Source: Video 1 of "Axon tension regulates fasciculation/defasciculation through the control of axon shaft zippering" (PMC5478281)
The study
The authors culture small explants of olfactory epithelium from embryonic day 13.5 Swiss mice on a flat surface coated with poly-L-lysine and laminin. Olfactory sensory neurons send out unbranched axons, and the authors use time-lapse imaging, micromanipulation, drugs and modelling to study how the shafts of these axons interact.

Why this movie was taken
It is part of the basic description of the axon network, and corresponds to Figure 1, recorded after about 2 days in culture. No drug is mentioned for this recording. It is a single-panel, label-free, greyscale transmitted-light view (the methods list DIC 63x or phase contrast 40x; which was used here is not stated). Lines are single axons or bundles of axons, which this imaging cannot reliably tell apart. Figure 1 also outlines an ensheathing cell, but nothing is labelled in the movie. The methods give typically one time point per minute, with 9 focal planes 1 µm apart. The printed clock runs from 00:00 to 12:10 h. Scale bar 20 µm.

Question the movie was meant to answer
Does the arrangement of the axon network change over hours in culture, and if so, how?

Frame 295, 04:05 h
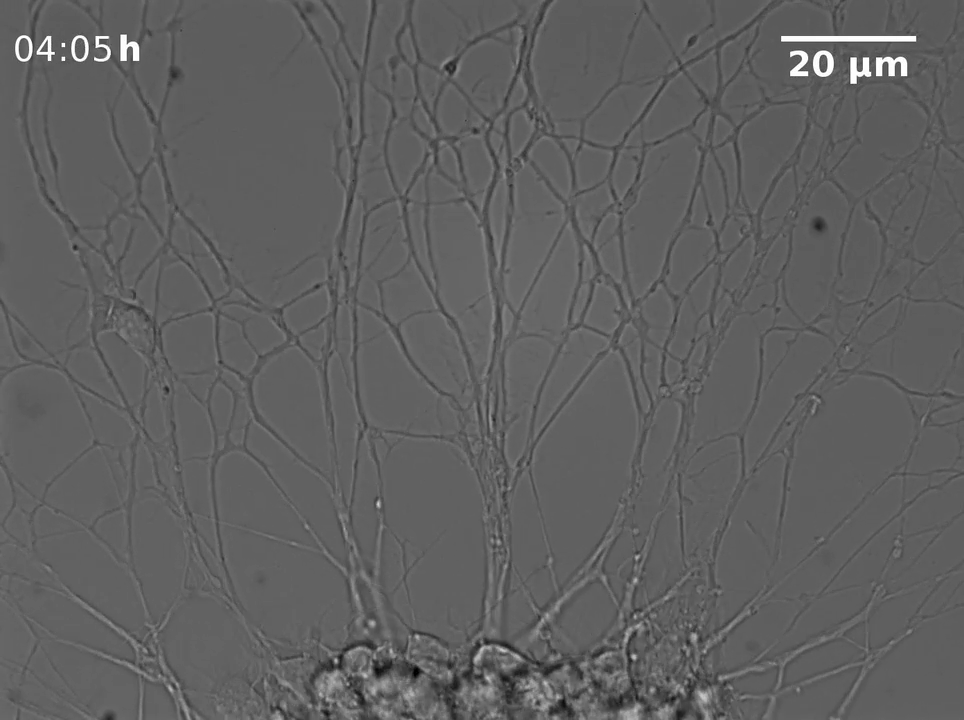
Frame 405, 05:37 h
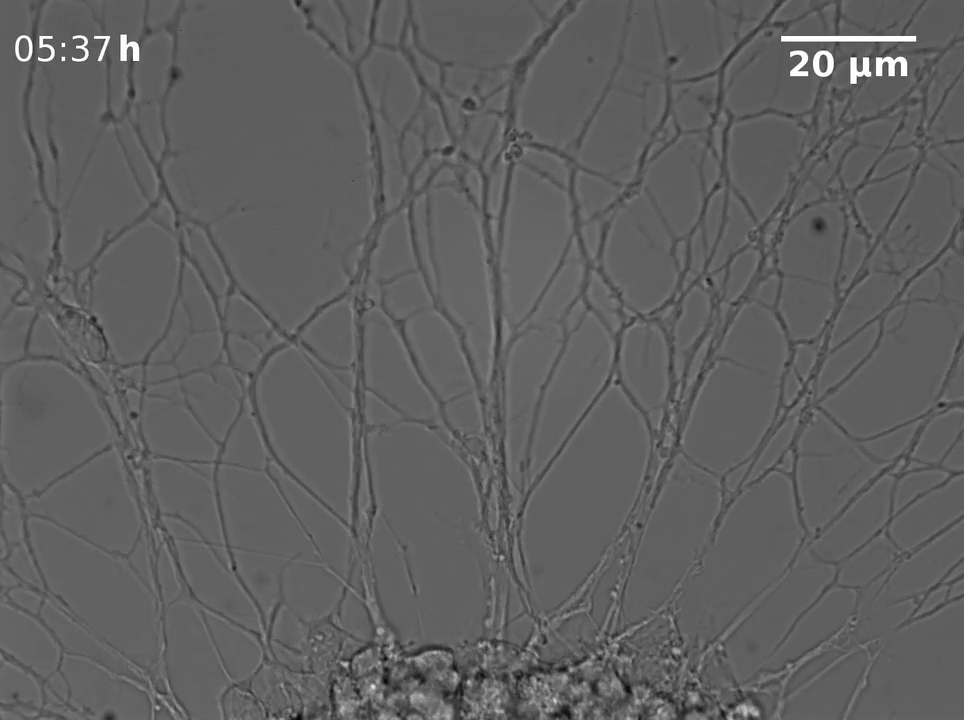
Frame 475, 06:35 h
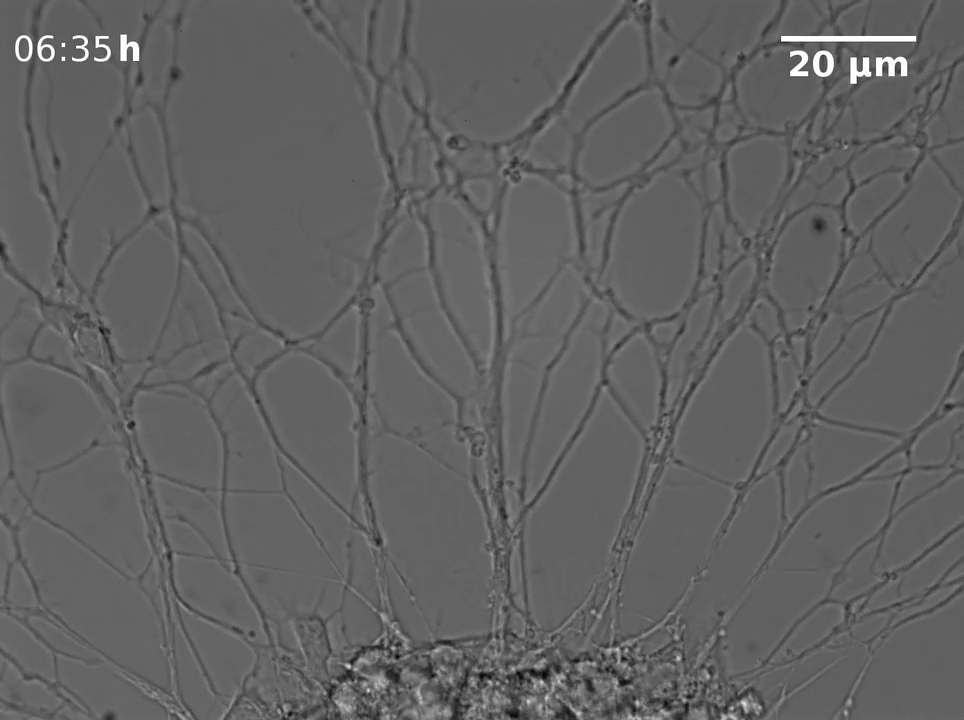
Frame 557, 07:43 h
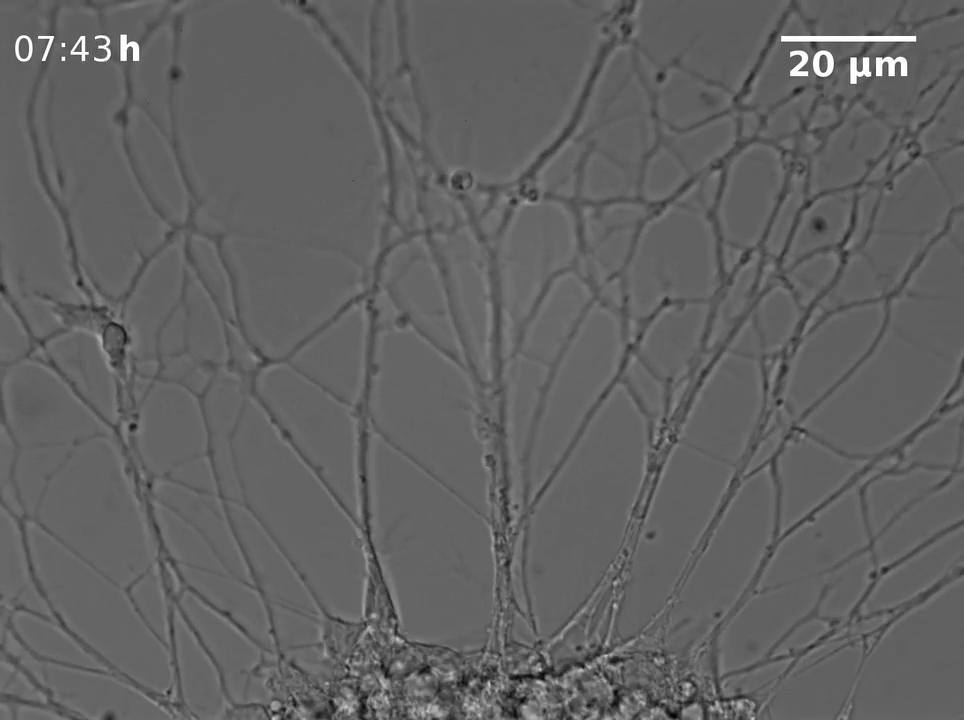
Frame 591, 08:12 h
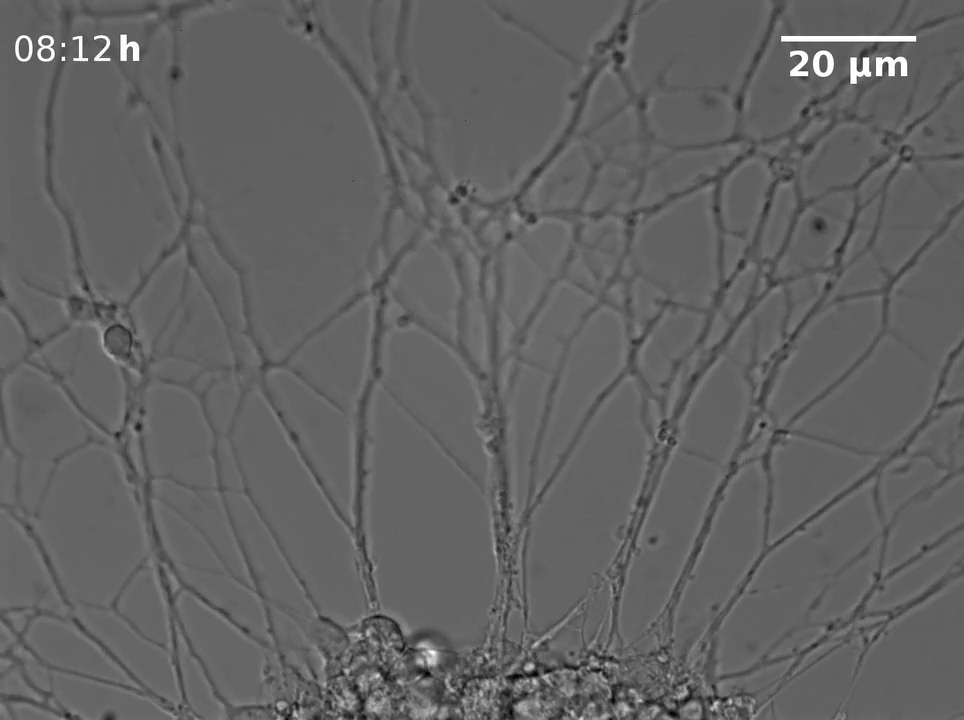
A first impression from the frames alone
Part of the distal network is hauled toward the explant for about 8 hours while the oblique bundle's marker bodies stay put. Seen: a dark body near the distal end of the central bundle can be followed at intervals from 04:05 to 12:10 and moves toward the explant by roughly 25–30 µm (estimated by eye from the contact sheets). A second body on the band's oblique border moves about 10 µm the same way between about 08:20 and 11:15. Granular material on the central bundle also drifts inward several µm late in the movie, while the body cluster on the oblique bundle hardly moves from 08:12 to 12:10. Stage drift or retreat of the whole explant therefore fits poorly. Inference: one connected family of shafts shortens or is reeled in, giving a slow directional movement on top of local, bidirectional zippering. Local zippering should shift forks both ways, so a sustained inward movement needs net tension, axon retraction, or retrograde transport of the bodies alone. The notes record short stretches of this movement but not its total length or the contrast between bundles.

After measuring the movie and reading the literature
Axon network creeps back toward its explant
In one 12-hour movie of nerve fibres growing from embryonic mouse nasal tissue, the outer network slides slowly back toward the tissue, about 28 micrometres in 8 hours for the best-tracked marker, across much of the field rather than in one family of bundles; the cause is untested.

In this recording of one olfactory explant, the axon network does more than zip into bundles: its outer part also creeps back toward the tissue. What drives this cannot be tested here, because the far anchors are off screen and there are no substrate beads, cuts or drugs.

The movement itself is clear. The dark body named by the first reader travels 27.8 um inward between 04:05 and 12:10, and 3 of 3 tracked bodies move the same way, two with weaker matches. Over the last 4 h, 92 of 104 tracked features move toward the explant; with stricter matching it is 46 of 51. Forks and the outer margin travel with the bodies, which argues against cargo running along still shafts. The facing explant edge shifts by less than about 1 um by a noisy measure, and patches of explant agree along that axis.

The proposed contrast between bundles mostly dissolves. The oblique cluster is nearly still, but it lies close in; further out, the oblique sector moves 7.6 um (n=12) and the centre 9.4 um (n=5). The pattern is a faster distal zone, median 7.3 um beyond 59 um and 3.2 um nearer. Inside 59 um there is no gradient (rho -0.11).

I favour early retraction as the distal hold weakens, at about even odds. The paper describes retraction and collapse as the third culture stage, at 3-5 days, and growth cones losing grip before it. One cable between two clusters shortens from 29.1 to 21.4 um, partly as a loop closes on it. Against simple shaft shortening, points along the central bundle move unevenly, 1.9 um in the middle and up to 5.8 um nearer the explant, and two neighbouring clusters keep their spacing. Some flow bands late in the movie are slightly outward. Mesh compaction by zippering therefore remains a serious rival, and the sides of the explant converge by about 2-4 um on weak matches, so explant compaction may contribute.

The paper does not report or plot this movement in the passages and figures I opened. Its length data stop at 178 min and its panels at 400 min. What is left as new is a measured, early, field-wide instance of a retraction already known as a later stage.

Two cautions. Distal sharpness falls while explant sharpness rises, so height or focus changes. The movie and Figure 1A scale bars disagree by about 1.55, so 28 um could be 43 um.

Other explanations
1. Zippering and loop closure alone compact the mesh and bring its margin inward. For: forks move at 0.3-2 um/min in the paper, loops close throughout, the moving zone is the meshed distal part, and spacing between some bodies does not shrink. Against: 22-28 um carried by attached bodies in one direction for hours; outward-opening forks should zip outward. Cannot be separated without substrate beads. About 28%.
2. Explant compaction or rounding pulls the shafts in, as in Figure 1 supplement 1. For: explant patches converge sideways by about 2-4 um (weak matches), proximal granules move 3-6 um, explant sharpness rises 33.8 to 66.2. Against: facing edge does not retreat and distal points move more than proximal. About 15%.
3. Transport of bodies along still shafts: forks and margin move too. About 3%.
4. Focus, drift or zoom: distal sharpness falls 7.6 to 0.8, so focus or height does change, but no 28 um lateral shift follows. About 2%.
5. Local tethering of the oblique cluster: a thin thread attaches nearby; may explain part of its low movement, not the whole finding. About 2%.

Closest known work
Nearest opened: PMC5478281 (source, opened in part): same culture, later-stage retraction and collapse and loss of growth-cone grip. Left as new: a measured net inward movement within Video 1, at about 2-2.5 days, during fasciculation, with a faster distal zone and no retreat of the facing explant edge.
PMC4699001 (opened): same group's abstract, zippering 0.2-1 um/min; no net inward motion.
PMC3222678 (opened at passages): clusters migrate centripetally, linked by straight fasciculated neurites inferred to be in tension; cell bodies in patterned cultures, not explant axon shafts.
PMC5660205 and PMC7563147 (search abstracts only): axons are contractile and maintain tension.

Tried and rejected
Rejected: stage drift, repeated frames, zoom; dark spots as substrate beads; transport of bodies alone; a central-versus-oblique difference as the main pattern. Tested and failed: smooth distance gradient inside 59 um; uniform shortening along the central bundle. Withdrawn: 86 to 58 um shortening of the central bundle. Technical: memory failure; a check returned nothing; a check stopped at frame 793.

